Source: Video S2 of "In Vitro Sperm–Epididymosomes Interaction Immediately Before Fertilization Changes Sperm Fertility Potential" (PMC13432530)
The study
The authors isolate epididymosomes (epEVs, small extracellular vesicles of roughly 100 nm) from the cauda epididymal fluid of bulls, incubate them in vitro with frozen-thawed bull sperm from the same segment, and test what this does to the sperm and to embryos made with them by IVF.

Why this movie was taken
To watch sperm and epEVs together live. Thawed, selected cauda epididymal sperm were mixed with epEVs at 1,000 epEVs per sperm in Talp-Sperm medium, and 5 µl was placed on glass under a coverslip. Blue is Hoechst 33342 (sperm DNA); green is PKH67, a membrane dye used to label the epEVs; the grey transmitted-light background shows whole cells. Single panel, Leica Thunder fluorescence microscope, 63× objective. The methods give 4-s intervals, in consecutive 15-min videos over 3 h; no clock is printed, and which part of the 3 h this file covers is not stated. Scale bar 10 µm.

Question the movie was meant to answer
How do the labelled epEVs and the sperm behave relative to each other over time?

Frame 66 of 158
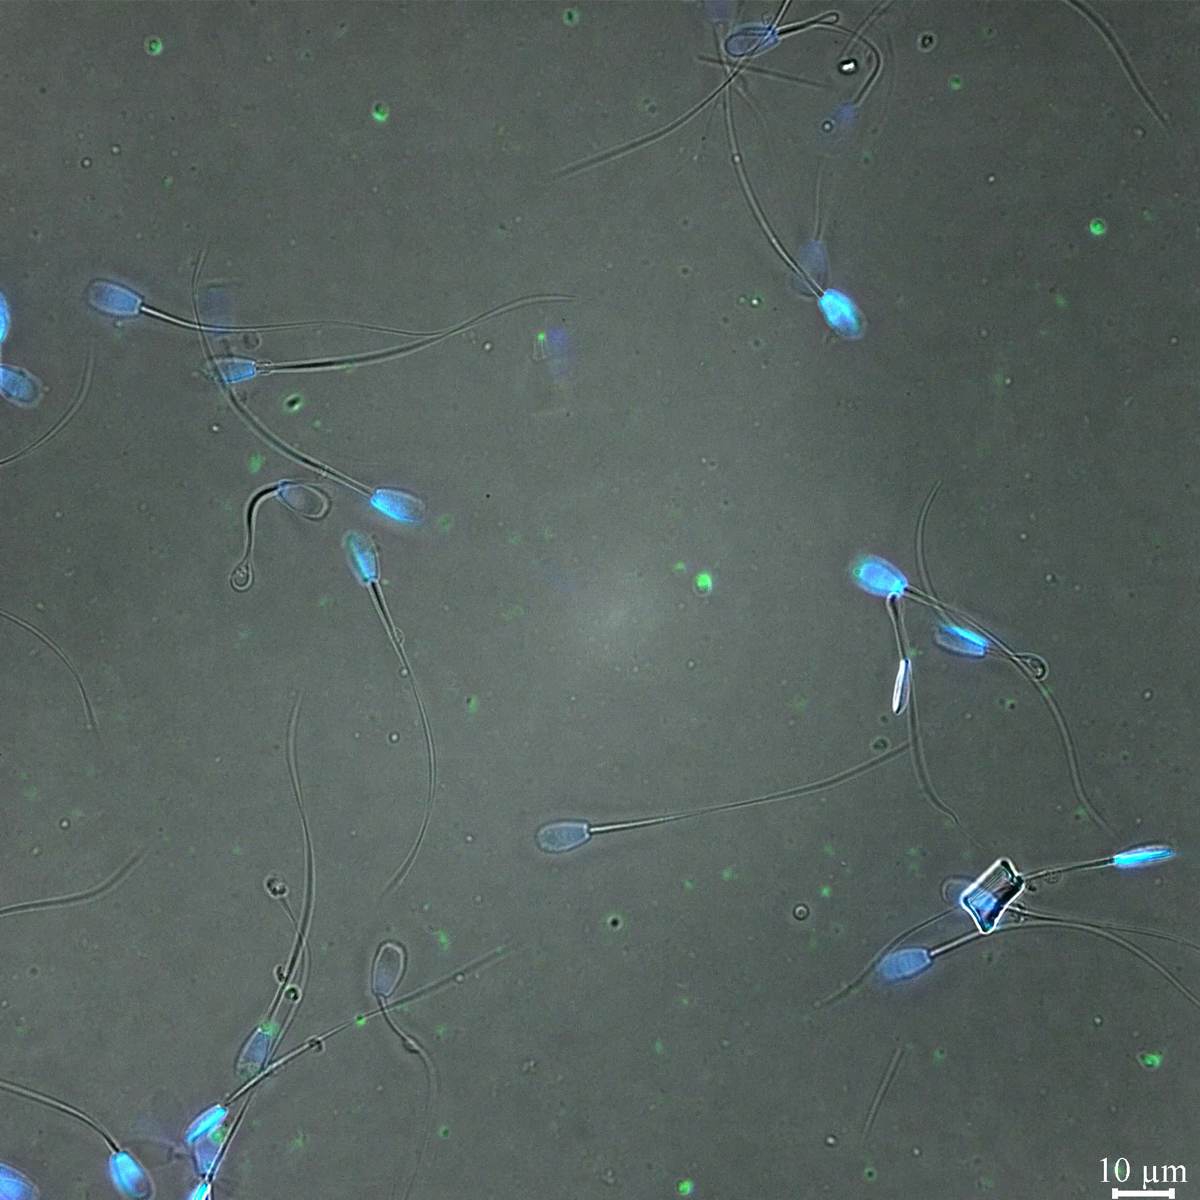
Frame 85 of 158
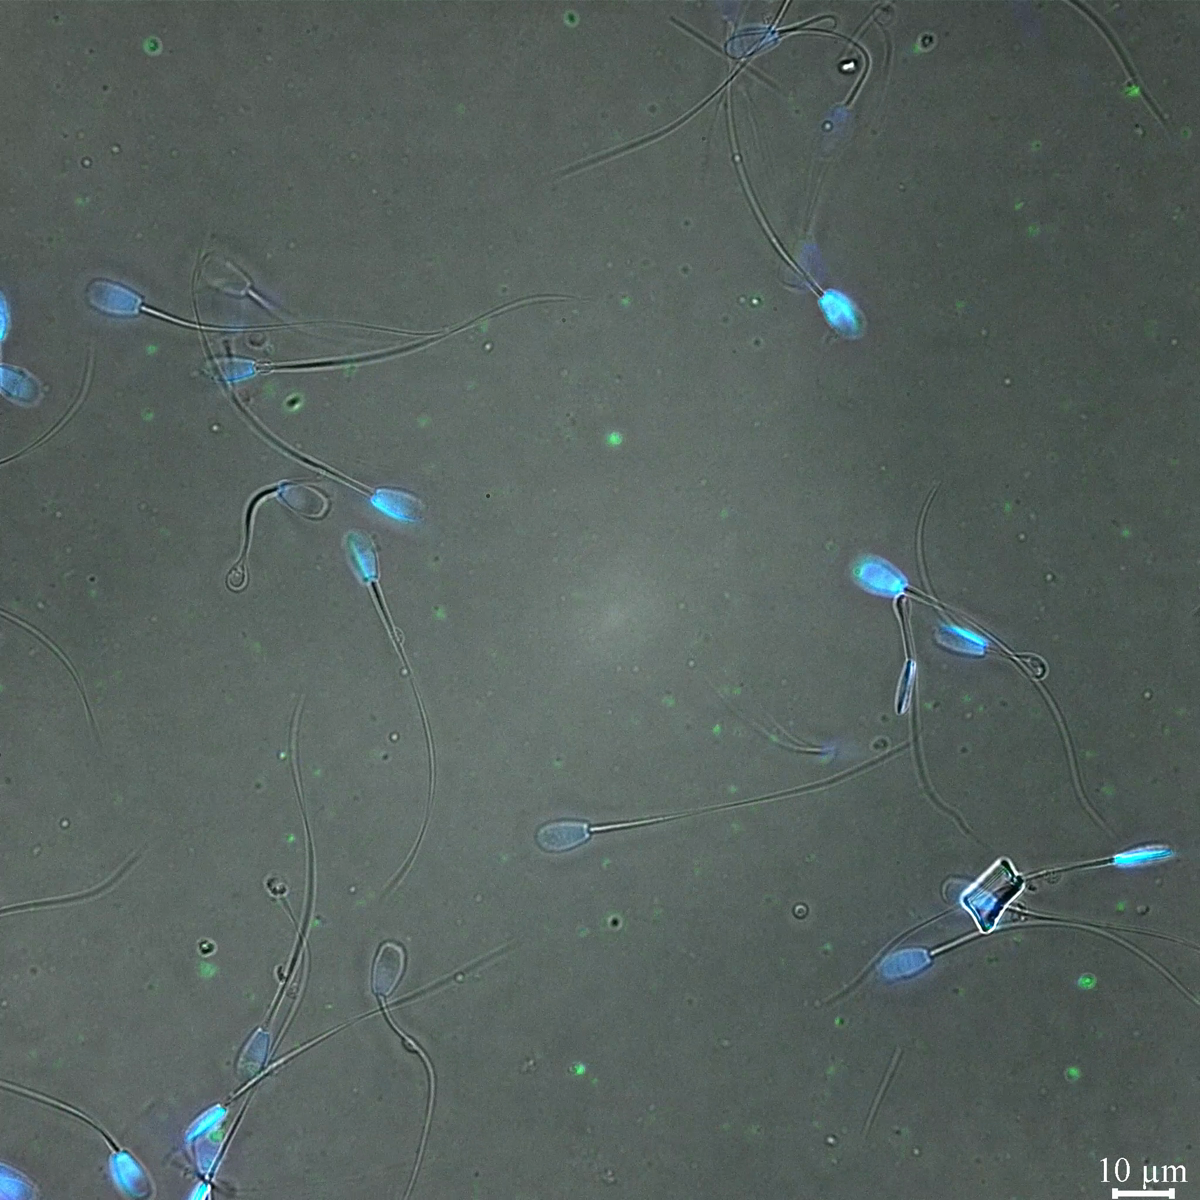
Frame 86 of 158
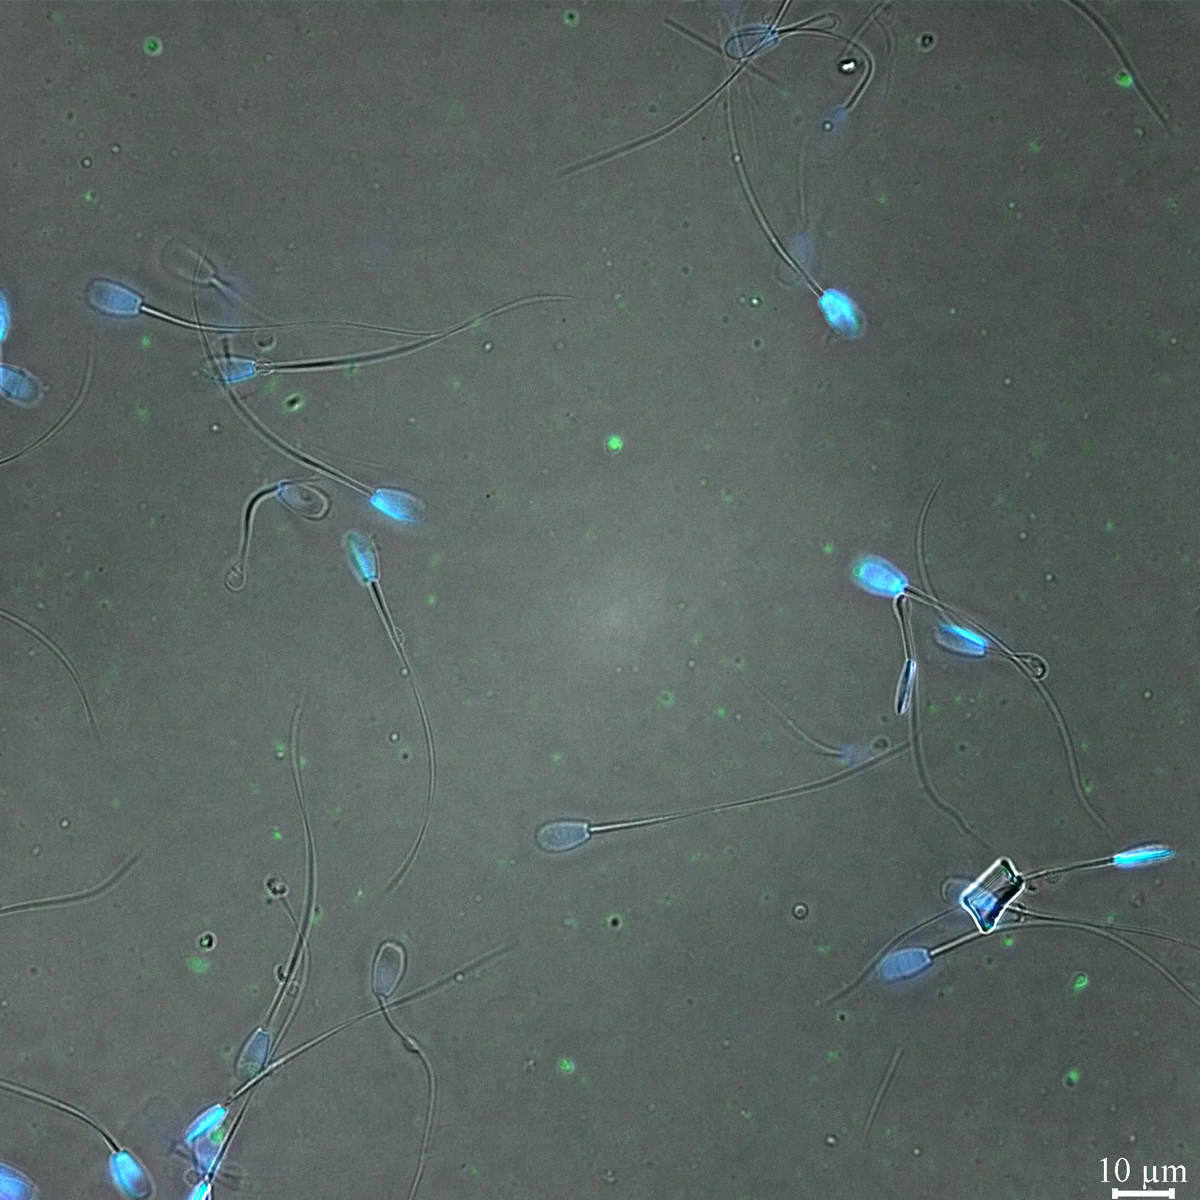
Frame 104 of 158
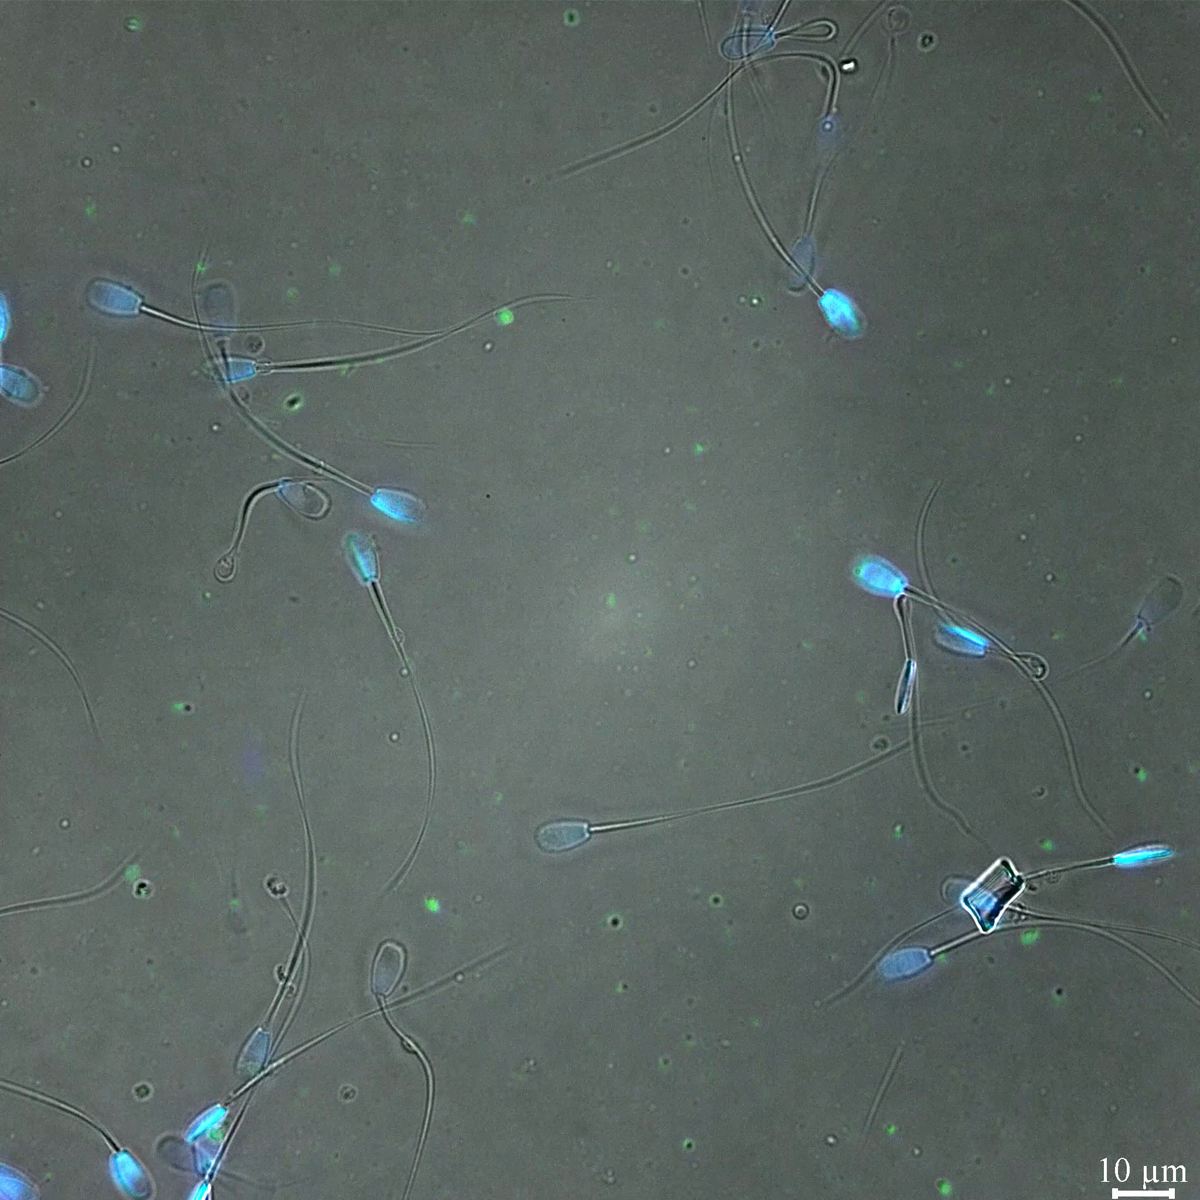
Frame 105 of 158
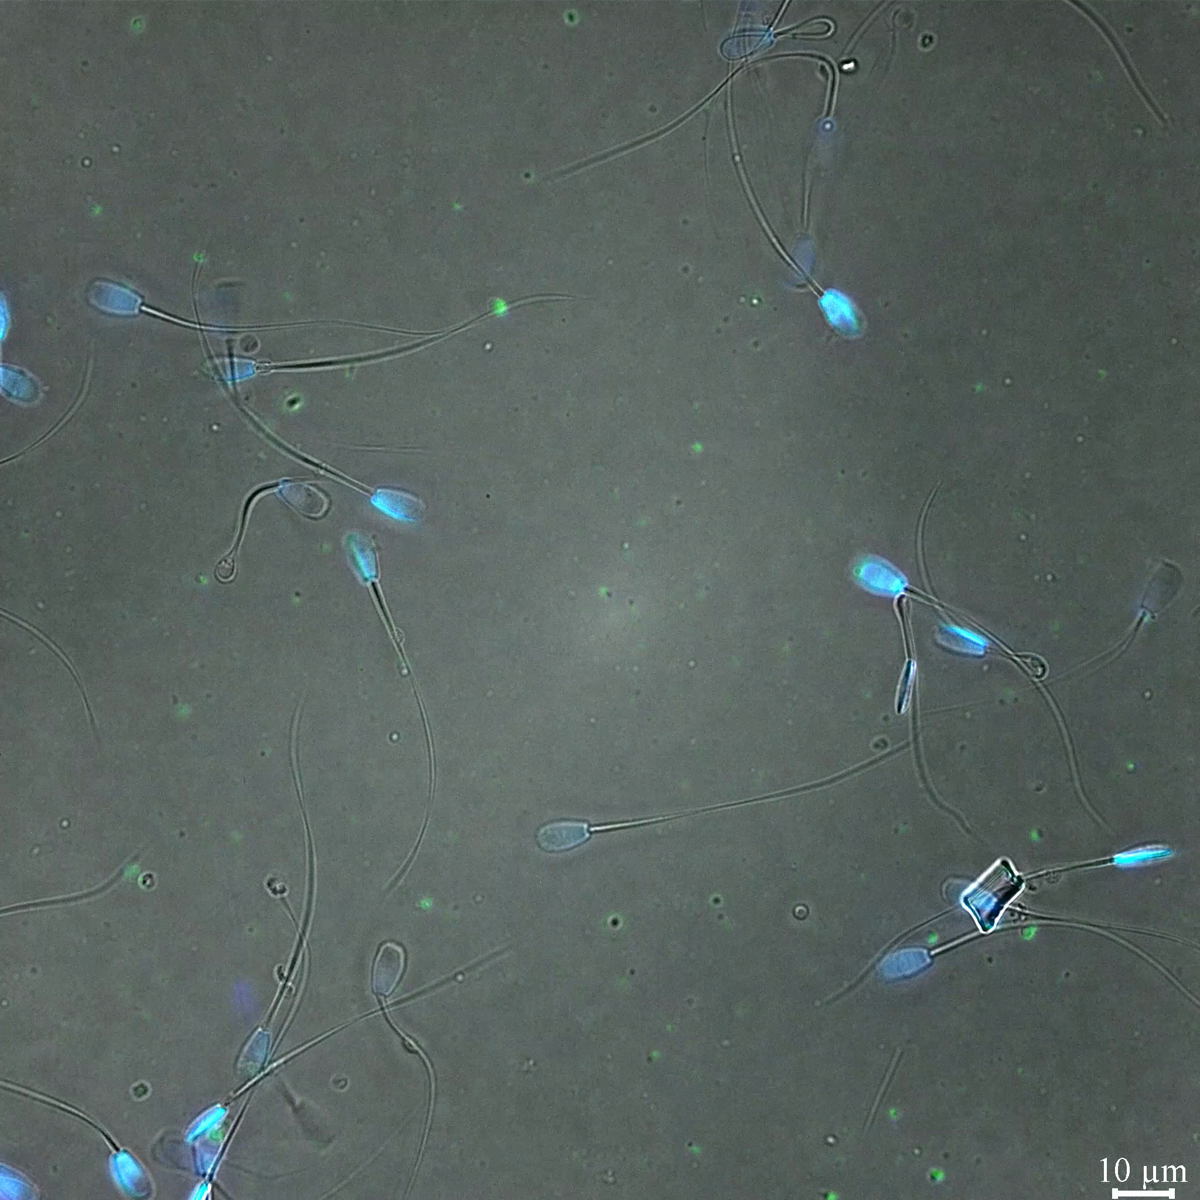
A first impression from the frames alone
One compact PKH67 spot stays on the same side of one sperm's neck through swimming, turning, collision and drift. Seen: the spot keeps its side of the neck for most of frames 62-158, dimming when the head blurs. It survives another sperm crossing the head around frames 113-115, and late on a free cluster gains on the cell without the spot leaving. Inference: a particle is mechanically attached at the neck or anterior midpiece. Single sites like this, rather than whole-cell coating, would suggest patchy or rare binding. The cell is probably the same as the earlier carrier, but gaps off the field prevent certainty.

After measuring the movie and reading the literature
Green spot rides on one sperm's neck
In one bull sperm, a green-labelled spot stayed on the same side of the neck while the cell swam, turned, was crossed by another sperm and slowed; what the spot is made of cannot be told from this movie.

What could not be tested comes first. There is no dye-only or unlabelled-vesicle movie, no raw simultaneous channels and no electron microscopy, so the nature of the label is open. One test went against me: I had read a dark body under the green spot as a lump of about 1 µm. It is present in 31 of 32 frames, but the same test also finds one at the mirrored, unlabelled corner in 32 of 32 and at most head-base corners of eight other sperm. It is largely normal head-base contrast, and I withdraw the size claim.

What remains is firm but narrow: one sperm, one movie. In head-fixed coordinates the green was brighter on the cell's right in 88 of 89 scored frames, while the heading swung from downward through rightward to upward. The neck exceeded the 95th percentile of sperm-free sites in 86 of 89 frames; three did not. In the last 32 frames transmitted-light tracking gave about 0.2 µm of scatter per axis over about 31 µm of travel. Another sperm crosses at frame 114, which could not be scored, and the spot is back at the same corner at 115. The movie also supplies a useful contrast: a free green signal sat at a stationary sperm's neck for just five frames and left. Passing contact is therefore real here, but it does not look like the carried spot. Strong dimming at 121-125 is probably focus, since the signal returns. By eye the spot is already on the cell at about frame 54, so binding itself was not seen.

The inference of mechanical attachment is supported. Rare or patchy binding is untested: swimmers were inspected only in selected frames, and at least one early swimmer also has green near its neck (frames 1, 2 and 5), possibly the same cell. An epEV cluster, a dye aggregate and labelled sperm membrane all remain possible.

The result is already in the source paper. Video S3 follows this very sperm, and the text says the interaction persists in motile sperm and is non-transient. Fig. 3A shows a green lump beside the neck of an epEV-treated sperm that the control lacks, and Fig. 2B shows discrete spots on heads. Earlier work reports post-acrosomal, acrosomal or midpiece delivery. What I add is a measured offset and constancy of side in a single cell, plus a caution that its composition is unknown.

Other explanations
1. Passing or trailing free cluster. Real in this movie: one stayed 5 frames (149-153) at a stationary neck. Against it here: same side in 88/89 frames and 0.2-µm scatter. Under 3%.

2. Labelled residual droplet, bleb or membrane flap of the sperm. For: a protruding bright dot on the labelled side in 121-126 by eye. Against: the dark body is also at the unlabelled corner (32/32) and in other sperm, so transmitted light gives little support. About 25%.

3. PKH67 aggregate without vesicles. For: documented for PKH dyes. Against: dye-in-PBS controls are only about 2-3% green by flow (Fig. 2A). Untested live. About 20%, part of the 75%.

4. Hoechst bleed-through or neck autofluorescence. Against: one-sided, spatially distinct from the blue, and no spot fixed at the neck by eye in passing swimmers at 45, 47, 108 and 110. But green near the neck does appear in a swimmer at frames 1, 2 and 5, perhaps the same cell. Under 3%.

5. Composite or channel-lag artefact. Explains offsets of a few pixels (green to corner-body median 3.2 px while moving, 1.0 px later), not persistence. Under 3%.

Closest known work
Nearest: PMC13432530 (source, passages opened): same cell, same persistence claim (Video S3) and a neck-side lump in Fig. 3A. Left as new: only the numbers for side and offset in one cell.

PMC6474069 (passages opened): mouse epididymosomes tether to the post-acrosomal domain; fixed cells, cargo label.

PMC3681974 (passages opened): bovine vesicles transfer DilC12 to acrosome and midpiece; regional label.

PMC7264351 (passages opened): motile human sperm with EV dye in movies; diffuse label.

PMC6208369 (passages opened): oviductosome miRNA label on head and midpiece, one miRNA at the centrosome.

PMC7293335 (passages opened): PKH enlarges particles and forms EV-free aggregates.

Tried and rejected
My first draft claimed a lump of about 1 µm visible in transmitted light at 80%. I withdraw it: the mirror corner (32/32) and most stationary-sperm corners pass the same test. Automatic dark-body picking and lag fit in a check were unstable and are unused. Automatic S3-to-S2 frame matching failed; cell identity is by eye. Stage drift at most 0.5 px. Diffuse green over many stationary heads prevents using them as neck-spot controls. Swimmers were inspected in selected frames only, so no prevalence is claimed.

